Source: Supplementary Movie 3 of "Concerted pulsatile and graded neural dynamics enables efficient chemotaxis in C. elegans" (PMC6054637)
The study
The authors examine how chemosensory neurons of C. elegans, including the AWA pair that senses the attractive odour diacetyl, respond to smooth odour gradients, and how that activity relates to the way worms move.

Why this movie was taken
It is an example from a test in which AWA is switched on by light instead of odour. A single young adult, freely moving, carries the light-gated channel Chrimson in AWA (odr-7 promoter; strain CX16573). Test worms were raised on food with all-trans retinal, which was left out for controls; the description does not state which group this worm is from, but it says AWA is activated. In each trial the experimenter waited for a forward run, then gave 10 s of green light (545 nm, 14 mW/cm2). The view is a single greyscale panel with the worm dark on a grey background; neural activity is not displayed. No clock or scale bar is visible in the first and last frames; frame interval and light on and off times are not given.

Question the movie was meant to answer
Does artificial activation of AWA affect how the worm moves, during the light and after it?

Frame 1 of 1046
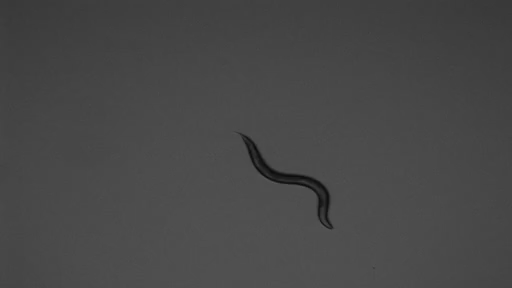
The worm's locomotor circuit is probably in, or ready for, its forward-crawling programme: the body holds a smooth, shallow S-wave with no deep omega bend or coil. The tail is the fine whip-like tip and the head is the blunter, paler end, where the pharynx lies. One still frame cannot separate forward crawling from a reversal or a pause.

From other work, worms crawl by alternately contracting dorsal and ventral body-wall muscles, with AVB and B-type motor neurons favouring forward movement and AVA and A-type motor neurons driving reversals. Reversals and sharp turns break up the runs. AWA, a ciliated pair in the head, normally detects diacetyl through the receptor ODR-10, depolarises through TRPV channels, and influences AIA, AIB, AIY and AIZ, interneurons that bias the choice between running and turning. Rising attractant generally suppresses turning, while falling attractant makes it more likely.

Chrimson, once loaded with retinal, lets green light depolarise AWA directly, bypassing odour and receptor. The test is therefore whether AWA activity alone can prolong a run, and whether its sudden loss at light-off provokes a turn. AWA activity is not displayed and light timing is unmarked, so this posture serves only as a starting point.

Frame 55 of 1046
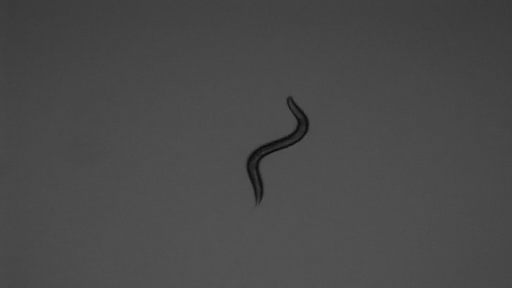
The worm's locomotor circuit drives forward crawling along a curve and then reorients, so early in the clip, still in the dark, the animal is already steering on its own. Travel is head-first: against specks probably fixed on the agar it gains about a quarter of a body length every two frames, because the view follows the animal; this settles the direction that the first note left open. The body axis rotates steadily to one side, and near-identical postures recur because the wave is fast, not because the body freezes. About 30 frames in, a hesitation or one short backward step is possible but not certain. The head then bends sharply back across, and by the current frame the axis has turned through roughly 100° in all, without coiling into an omega.

Probably B-type motor neurons keep the wave going while head motor neurons such as SMD and RIV, known from other work to steer and turn, bias and then deeply bend the neck. Since no light has come on yet, this is spontaneous turning and says nothing about AWA.

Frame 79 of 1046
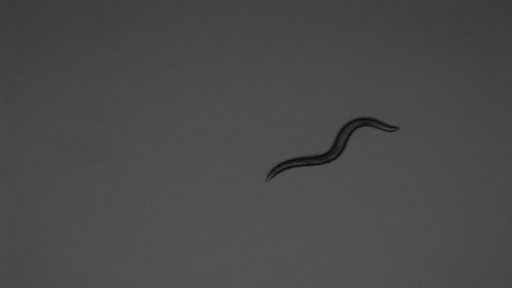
The green-light pulse falls within this interval, and the worm runs forward right through it without an omega turn or coil. An on-screen label marks the light, which comes on just after the reorientation, so that turn was not caused by the light, and goes off about 20 frames later.

Head bends pass back along the body in about four frames per cycle, and the body moves along its own wave by roughly a quarter of its length every two frames, the same pace as before the light. The heading veers by about 35° while shallow bends persist, so steering continues within the run.

If retinal is present, Chrimson should be depolarising AWA, which excites AIA through gap junctions (PMC6894930) and could thereby suppress turns; one smooth pulse in a run that was already under way cannot prove that, and the unchanged pace gives no sign of faster crawling. The brightness behind the pharynx and along the gut, seen only during illumination, is probably intestinal fluorescence, not AWA activity. The light has just gone off, and the head has bent to the other side within the ordinary body wave, with no turn yet.

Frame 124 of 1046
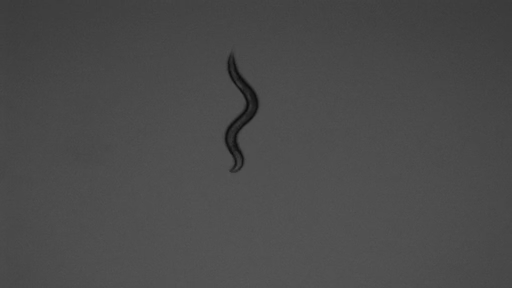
The worm loses its forward run soon after the light goes off and then makes a large reorientation. It runs on for about 8 frames, then the wave slows and the bends creep slightly toward the head, probably a slow backward step. The head casts to both sides while the body axis hardly changes, and between about 20 and 26 frames after light-off the tail tip reaches onto new ground, which again fits backing. The head then hooks sharply one way and at once bends deeply the other way. That bend passes back along the body, as in a forward turn, and swings the animal well over a right angle from its former heading, without a coil. A regular forward wave follows.

Probably B-type drive faltered and AVA briefly engaged before SMD and RIV made the deep head bend. Loss of AWA drive may have weakened AIA's restraint on AIB, allowing this.

The order, run, stall, backing, turn, fits an off-response. The backing is slow and shallow here, though, the deep turn comes about 28–30 frames after light-off, and the worm also turned before any light, so a spontaneous turn remains possible.

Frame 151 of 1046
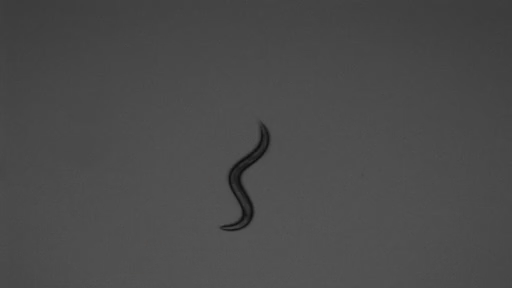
The worm runs forward through a second light pulse without a sharp turn: light is on from soon after the previous frame until just before the current one, and the body keeps its S-wave with no omega bend or coil. Each head bend passes tailward, and the body follows its own track by about a fifth of its length every two frames for the whole pulse, without a reversal. Its axis veers by roughly 40° early in the pulse, then swings most of the way back, which looks like weathervaning or ordinary head steering within the run.

If Chrimson is depolarising AWA, AIA may be restraining AIB and its reversal circuit. Two pulses of uninterrupted running fit that, but light is deliberately given during runs, which favours this result by itself. The gut again brightens only in light, supporting intestinal fluorescence. Light has just ended, too recently to judge any off-response.

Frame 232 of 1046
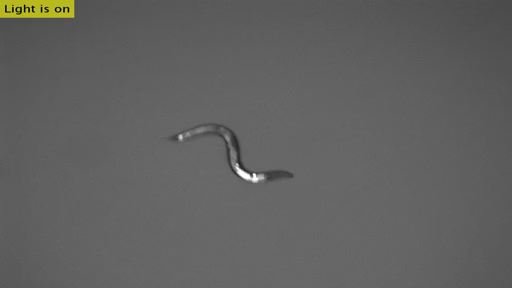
The worm breaks its run with a first reversal soon after light-off, and later makes its first clear omega turn, all in the dark between pulses. It runs on for about 14 frames, then the tail bends to new ground and the body slides backward along its track for some 8 frames, by most of a body length. Forward crawling resumes without a sharp turn, but the head steers steadily to one side and the axis veers by more than a right angle over the next 30 frames. A second reversal of about a body length follows, and the head folds back until it crosses the body, an omega that leaves the worm on a nearly reversed heading.

From other work, AVA and A-type motor neurons drive such reversals, and RIV and SMD help bend the head deeply. The first reversal, starting about 14–16 frames after light-off, could reflect lost AWA drive releasing AIB from AIA. The second reversal and omega, about 58–74 frames after light-off, are as likely to be spontaneous.

A third pulse is now on. The non-fluorescent pharynx ahead of the bright anterior gut confirms the head's new direction, and because the omega preceded this light, AWA activation did not cause it.

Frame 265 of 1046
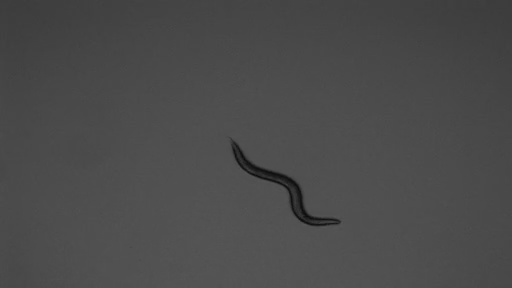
The worm carries on with a forward run through the rest of the third light pulse, with no omega turn and no reversal. The head bends alternately to the two sides, and each bend moves rearward along the body, which advances along its own wave by about a fifth of its length every two frames. This head-to-tail wave fits B-type motor neuron drive. The body axis veers only by about 20°, so the sharper head hooks were ordinary steering swings that never became a turn.

If Chrimson is working, AWA depolarisation may be helping to hold the reversal and turn circuits down, but the run was under way when light was given. The light has just gone off, too recently to judge an off-response.

This pulse lasts about 30 frames, against 20 and 24 for the first two. If every pulse was 10 s, the movie does not run at one constant rate, so delays are best counted in frames.

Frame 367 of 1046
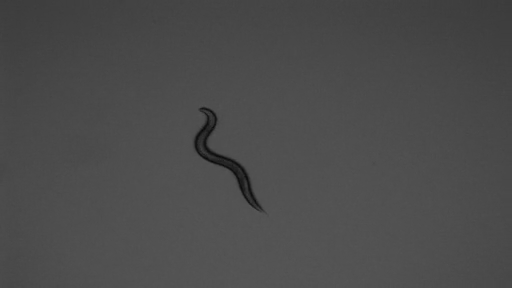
The worm switches from running to repeated reversal and turning in the dark after the third pulse. It runs on for about 16 frames with little change of heading, then the tail swings out onto new ground and the body backs along its track for about 8 frames, by roughly a body length. After a few forward steps on an axis about 50° away, it reverses again and the head folds round until the body closes into a loop, an omega that ends more than 100° from the previous axis. It runs forward once more, makes a third reversal, and a deep head bend turns it by a further 120° or so. It then resumes a regular forward wave with the head hooking.

This is the strongest clustering of turns so far. Each time the reversal comes first, as expected if AVA and A-type motor neurons take over before RIV and SMD bend the head. Loss of AWA drive could have relieved AIB of AIA's restraint, and the first reversal, about 16 frames after light-off, matches the delay after the second pulse. The omega, about 48–52 frames after light-off, and the third reversal come later, and similar turns occurred before any light, so spontaneous local search remains plausible for them.

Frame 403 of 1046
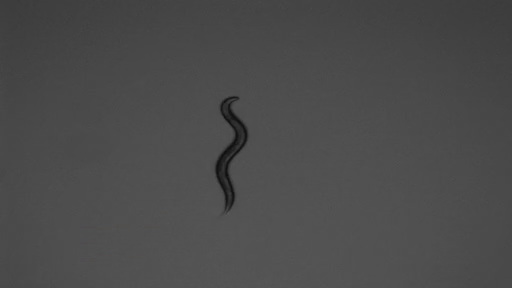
The worm has stopped its cluster of turns and runs forward throughout a fourth light pulse, which starts just after the previous frame and ends just before this one. In the light the head swings to one side and the other about once every four to six frames, each bend passes tailward, and the body follows its own wave by about one sixth of its length every two frames, with no pause or reversal. Postures that look alike are therefore separate cycles of the wave. The body axis rotates by about 40°, mostly early and without a coil or omega turn, so this is probably head steering.

If Chrimson is active, AWA may be restraining the reversal and turn circuits through AIA and AIB. The uninterrupted run fits that, but the turning bout had already ended before the light, and the pace is no faster than in earlier pulses. Light has just gone off, too recently for any off-response.

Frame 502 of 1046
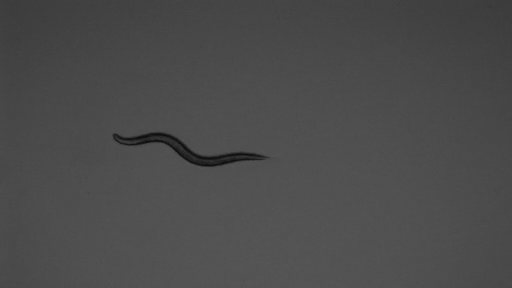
The worm stops and backs up almost as soon as the fourth pulse ends, then makes two omega-like turns before it runs again. Within about 4 frames of light-off the wave stalls, and by 6 the tail is extending onto new ground; the body backs in two bouts, separated by a head hook, until about 20 frames after light-off, by more than a body length in all. The head then folds right back beside the body, a first omega. The worm lingers in this bent shape for about 15 frames, with the mid-body bend nearly fixed while the head probes, then moves forward a little. A second reversal follows, and the head crosses the tail in a tight loop, after which the worm leaves on a new axis and crawls forward slowly.

This is the promptest and fullest sequence after any pulse here, reversal and then omega. It fits an off-response: falling AWA drive may release AIB from AIA, recruiting AVA for the reversal and RIV and SMD for the deep head bend. The second reversal and loop, about 46–62 frames after light-off, and earlier turns before any light keep spontaneous turning possible. The recovery needs no new AWA activation, since no pulse is visible.

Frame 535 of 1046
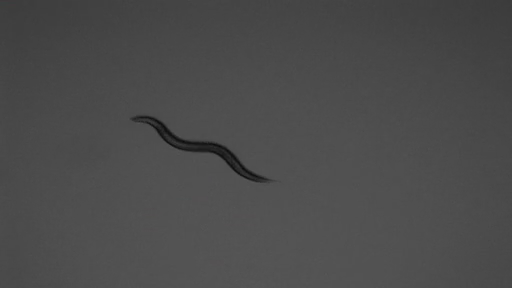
The worm keeps up its crawling wave through a fifth light pulse, which starts soon after the previous frame and ends shortly before this one, and it makes no omega or other sharp turn. The body axis rotates by only about 15–20°, mostly around light-on, then stays nearly steady as the head bends to either side, probably shallow head steering within an ongoing run. The bends travel tailward throughout, and the body follows them by about one sixth of its length every two frames, which fits B-type motor neurons driving a forward wave with no reversal.

All five pulses have now passed without a sharp turn or reversal, unlike the dark intervals. If Chrimson is depolarising AWA, that fits AIA holding back AIB and the turn circuits. Because each pulse is given during a run, though, a no-retinal control is needed to separate this from ordinary persistence. It is too soon to judge any off-response.

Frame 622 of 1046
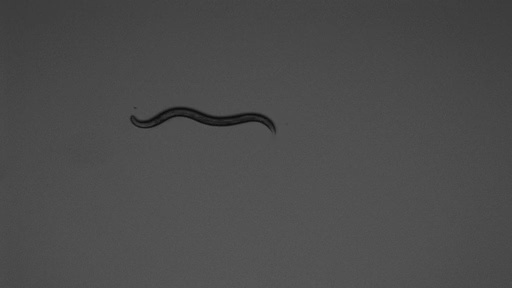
The worm curves for a long stretch after the fifth pulse, interrupted by short backing, and then makes a full reversal and a deep turn. A few frames after light-off it hesitates, perhaps sliding back by about a tenth of its length, and then runs on. Over about 60 frames the body axis rotates steadily to one side by roughly a right angle, with the head repeatedly hooked toward that side, probably biased steering through SMB and SMD motor neurons. About 36–42 frames after light-off it backs by some 0.4 body length, measured against specks probably fixed on the agar, and then runs on without a sharp turn.

About 55 frames after light-off it stops, and then reverses for some 16 frames, by more than a body length. A deep fold follows, and the worm runs out with its blunt head on an axis over 100° from the one it held before, an omega-like turn. Probably AVA drove the reversal and RIV and SMD the fold.

The early hesitation is the only event promptly tied to light-off, and it is slight. The large reversal and turn, about 60–80 frames after light-off, are poorly tied to it. This pulse therefore gives little support for a strong off-response, though a raised probability of backing would still fit.

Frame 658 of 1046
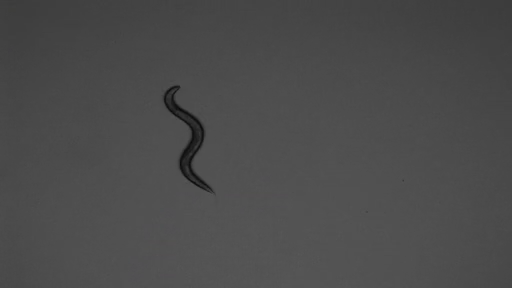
The worm goes straight from its last sharp turn into a curving forward run, and a sixth light pulse passes without an omega turn or coil. At light-on the anterior has already angled onto a new course while the rear still lies along the old one. The rear then swings into line, as expected when the body follows the head. Late in the pulse, bends travel from neck to mid-body, and the worm shifts head-first around light-off, fitting B-type motor neuron drive.

The heading still veers by about 65°, mostly around light-on and again late in the pulse, always toward the same side. This is probably biased head steering through SMB and SMD. If Chrimson is active, AWA may restrain reversals and sharp turns through AIA without straightening the path, since the second and fourth pulses also included gradual veers of about 40°. Selecting forward runs for stimulation could produce the same pattern. Light has just ended, so any off-response remains to be seen.

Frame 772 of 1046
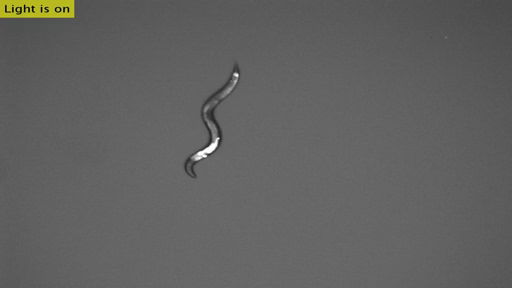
The worm runs on in a curve for about 34 frames after the sixth pulse, then reverses far and turns back almost completely in the dark. No backing follows this light-off promptly; the axis veers gradually as the head steers. From about 34 to 52 frames after light-off the whole body slides tail-first along its track, by probably about two body lengths, the longest reversal so far. The head then folds sharply over, an omega that lets head and tail exchange sides. The worm pauses for some 8 frames with its bends nearly fixed before the forward wave returns.

Over the next 30 or so frames the axis rotates a further 85° or so, probably through biased SMD and SMB drive, then swings back by about 50°.

Long AVA drive followed by RIV and SMD would give this order. Lost AWA drive could have released AIB, but the delay is long, so a spontaneous reversal and omega are as plausible. The swing back was essentially over when light came on, so it cannot be assigned to AWA. In the light, the pale pharynx ahead of the bright anterior gut confirms the new heading.

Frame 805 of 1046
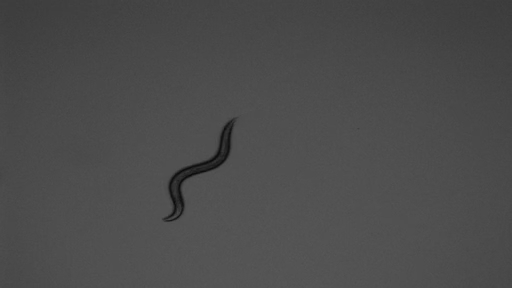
The worm carries on with a forward run through the rest of the seventh pulse, with no sharp turn or omega. Mid-pulse, the neck bend moves back to mid-body while the bend ahead of it in the cycle moves into the rear, the head-to-tail wave expected from B-type motor neuron drive. In several stretches small specks, probably fixed on the agar, slide tailward past the worm, so it is advancing even where it barely moves in the view or shifts slightly tail-first, because the view re-centres.

The body axis stays nearly steady at first, veers by about 25° in mid-pulse after the head swings to that side, then largely holds. This is probably SMD and SMB steering within the run. Activated AWA may be restraining reversals and turns through AIA, but all seven pulses without a sharp turn were timed to forward runs. Light has just ended, too recently to judge an off-response.

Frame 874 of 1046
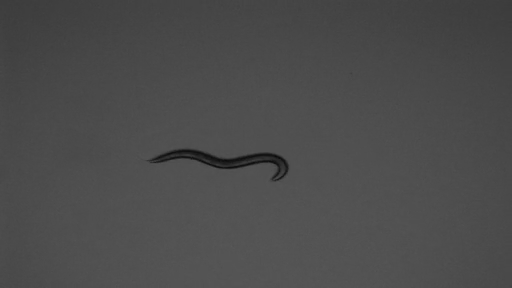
The worm backs up soon after the seventh pulse, runs again, and then makes a second reversal and one of the clearest omega turns in the movie, all in the dark. It goes forward for only about 6 frames after light-off; the tail then bends onto new ground, and by about 14 frames the body has slid back by at least a third of its length against specks probably fixed on the agar. Forward crawling resumes on nearly the same heading, so this reversal leads to no turn.

About 44 frames after light-off the worm stops and reverses again, by roughly a body length. The anterior then folds deeply back beside the mid-body, and by the current frame the head leads on an axis about 140° away, hooked to the opposite side from the fold.

Probably AVA drove both reversals, and only the second recruited RIV and SMD. The first is prompt enough to be an off-response, through AIB released from AIA's restraint. The omega appears roughly 56–62 frames after light-off, within the earlier spread of delays, so a spontaneous turn is equally plausible.

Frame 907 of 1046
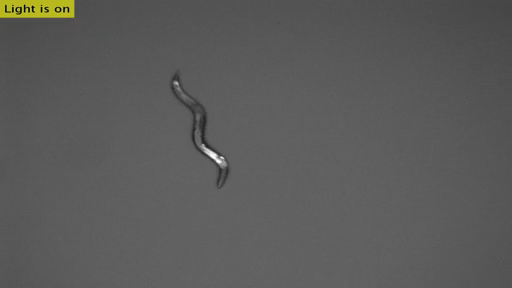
The worm completes the head-led part of its last turn under an eighth light pulse, settles into a forward run, and then stalls while the light is still on. Light comes on within about five frames of the previous one. The body axis swings by roughly 70–75° toward the side where the head was already hooked, almost all by 17 frames, then steadies and drifts back about 15°. The rear follows the anterior round without a coil. Because the hook preceded the light, AWA activation probably did not start this veer, the largest during any pulse so far, but neither did it stop it.

The head then bends the other way and back. Bends pass rearward, while a speck, probably fixed on the agar, slides tailward by more than half a body length; together these support forward crawling driven by B-type motor neurons. Over the last four frames the advance stops: the neck bend stays where it is, and the body edges backward by nearly a tenth of its length against the speck.

If Chrimson is working, AWA may restrain reversals and omegas through AIA while leaving SMD and SMB steering intact, but this first backing in light shows that any restraint is not complete.

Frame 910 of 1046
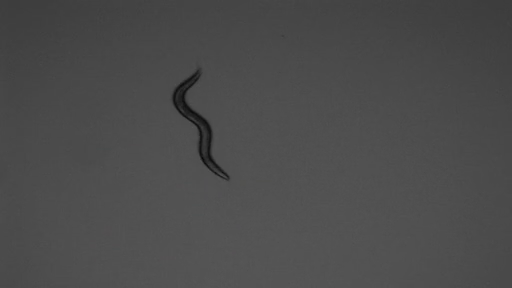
The worm's slow backing grows into a clear reversal as the eighth pulse ends. The blunt head has lost its sideways hook, and its tip now lies about where the neck bend was, while the whip-like tail extends onto new ground. Against the one speck, probably fixed on the agar, the body slides back along its own track by about a tenth of its length across light-off, and faster after it. View re-centring alone would not change posture like this.

Probably AVA and A-type motor neurons have replaced B-type drive. If Chrimson was active, the sudden fall in AWA could have relaxed AIA's restraint on AIB and strengthened AVA drive. The first backward movement, however, began about four frames before the light went off, so losing the light cannot have started this reversal; at most it may have made it faster and longer. No turn has followed yet.

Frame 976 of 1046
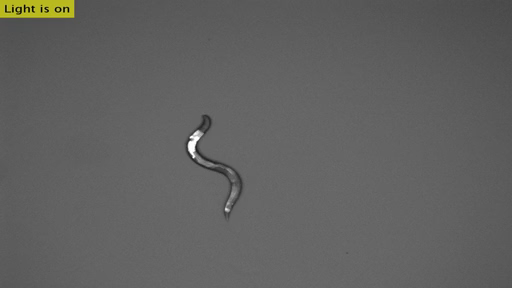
The worm extends its reversal after the eighth pulse, resumes crawling, then reverses again and makes the clearest omega turn in the movie. By about 10 frames after light-off the whole body has slid tailward, by some three quarters of its length relative to a speck assumed fixed on the agar, continuing the backing that began in the light. The head then hooks deeply, yet the wave resumes head-first with only about 20° of heading change, so this reversal led to no large turn.

After about 30 frames of forward crawling with a gradual veer, the worm reverses a second time, by about a full body length against the speck, and the head then folds round until it touches the tail about 56 frames after light-off. Probably AVA drove the backing before RIV and SMD bent the head. The worm leaves roughly opposite to its former heading.

The first reversal, having started before light-off, is weak evidence for an off-response, although AIB released from AIA could have prolonged it. The omega is late enough to be spontaneous. A ninth pulse has since come on; the dark pharynx ahead of the bright gut confirms the new heading, and the omega preceded this light.

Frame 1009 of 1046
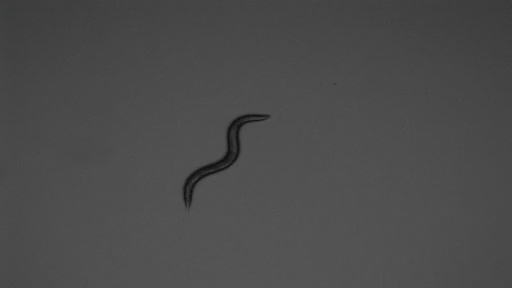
The worm keeps running forward through the ninth light pulse, along a curved path with no omega or coil. After swinging about 15° one way, the body axis rotates steadily by about 65° the other way. From mid-pulse the head tip points mostly toward the inside of this curve, so this is probably biased steering through SMB and SMD. If AWA is active, it may be suppressing reversals and sharp turns through AIA without straightening the run.

The axis keeps rotating across light-off, and the posture hardly changes. Yet relative to a speck, if it is the same one and fixed on the agar, the worm advances by roughly half its length, close to one body wave. Near-identical postures can therefore hide a full undulation.

All nine pulses now lack an omega turn, but they were timed to forward runs. Light has just ended, so any off-response remains to be seen.

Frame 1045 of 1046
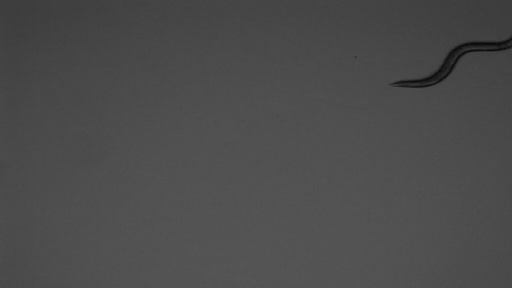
The worm stalls and backs up briefly after the ninth pulse, then returns to forward crawling on a new course without an omega. Measured against the speck assumed fixed on the agar, its advance stops about 2–4 frames after light-off and it hardly moves for several frames. The whole body then slides tailward by about a quarter of its length, until about 12 frames after light-off, as the tail tip reaches onto new ground and the head hooks. Six frames later the worm is moving head-first again, its axis rotated by about 30°, then about 45°. It then speeds up with shallow bends, to nearly half a body length per six frames, and its head leaves the field.

Probably AVA and A-type motor neurons took over for a moment before B-type drive returned. If AWA was being activated, its sudden silencing may have released AIB from AIA's restraint, producing a reversal but not the full turning sequence. Prompt reversals also followed pulses two, three, four and seven, so a light-off response is a reasonable reading. The sixth pulse had none, the eighth began before light-off, runs were selected and the worm also turned before any light, so only repeated trials with no-retinal controls could establish an AWA effect.

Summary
A crawling worm alternates forward runs with reversals and sharp turns. From other work, AVB and B-type motor neurons favour runs, AVA and A-type neurons drive reversals, and RIV and SMD help bend the head deeply. AWA excites AIA through gap junctions, and AIA supports forward movement in odour (PMC6894930); AIB favours reversals. Chrimson should let green light depolarise AWA without odour, if retinal is present.

Nine pulses were given, ending by about frames 77, 151, 263, 403, 533, 657, 805, 909 and 1009; they last 20, 24 and then 30–32 frames. In the light the worm ran forward, often along curves, without an omega; only the last four frames of pulse eight show slight backing. In the dark it reversed soon after most pulses and later usually reversed again into an omega or deep turn, for example around frames 217–223, 311–315, 423–427, 461–463, 709–715, 861–867 and 961–969. A curved reorientation by frame 55 preceded any light.

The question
The movie answers partly. During light, no omega or coil and almost no backing appeared in nine pulses, consistent with AWA activation suppressing reversals and sharp turns. But pulses were timed to forward runs, which would bias the result that way. Heading still veered by up to about 75° (frames 874–907). The pace during pulse one matched that before it, so no speed increase is seen.

After light, clear reversals began within about 16 frames of pulses two (frames 165–173), three (279–289), four (406–423), seven (811–819) and nine (1011–1021). Pulse one was followed by a stall and probable slow backing, and pulse five by only a slight hesitation. Pulse six had no reversal for about 34 frames. Pulse eight's reversal began about four frames before light-off and sped up after it. Deep turns followed at about 20–80 frames. Running in light, then backing and later reorienting in the dark, is the repeated pattern, and it favours an off-response. One worm of unstated retinal group, without a control movie, cannot show AWA causation.

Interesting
1. Steering continues while reversals and sharp turns are nearly absent in light (frames 622–658, 976–1009). AWA may affect the reversal and omega circuit more than SMB/SMD steering. Confidence is low to moderate. Test: compare curvature and reversal rates with no-retinal controls and sham-timed runs, then silence AIA or SMB.

2. Many first reversals after light-off lead straight back to crawling (pulses two, seven, eight and nine), whereas a second reversal some 35–60 frames after light-off usually ends in an omega. Backing and deep turning therefore appear separable. The early reversals are mostly shorter, perhaps because AVA engagement is too brief to recruit RIV and SMD. Pulse four, with a prompt reversal straight into an omega, is the exception. Confidence is moderate for the pattern, low for cause. Test: vary pulse length, track continuously, and image AVA, AIB and RIV calcium.

3. In light, the gut glows strongly behind the dark pharynx, with another spot near the tail (frame 232). This could be autofluorescence, a co-injection marker or off-target transgene expression; the last would complicate an AWA-only interpretation. The pattern is clear, its source uncertain. Test: image non-transgenic worms, take emission spectra, and repeat in worms expressing Chrimson only in gut.

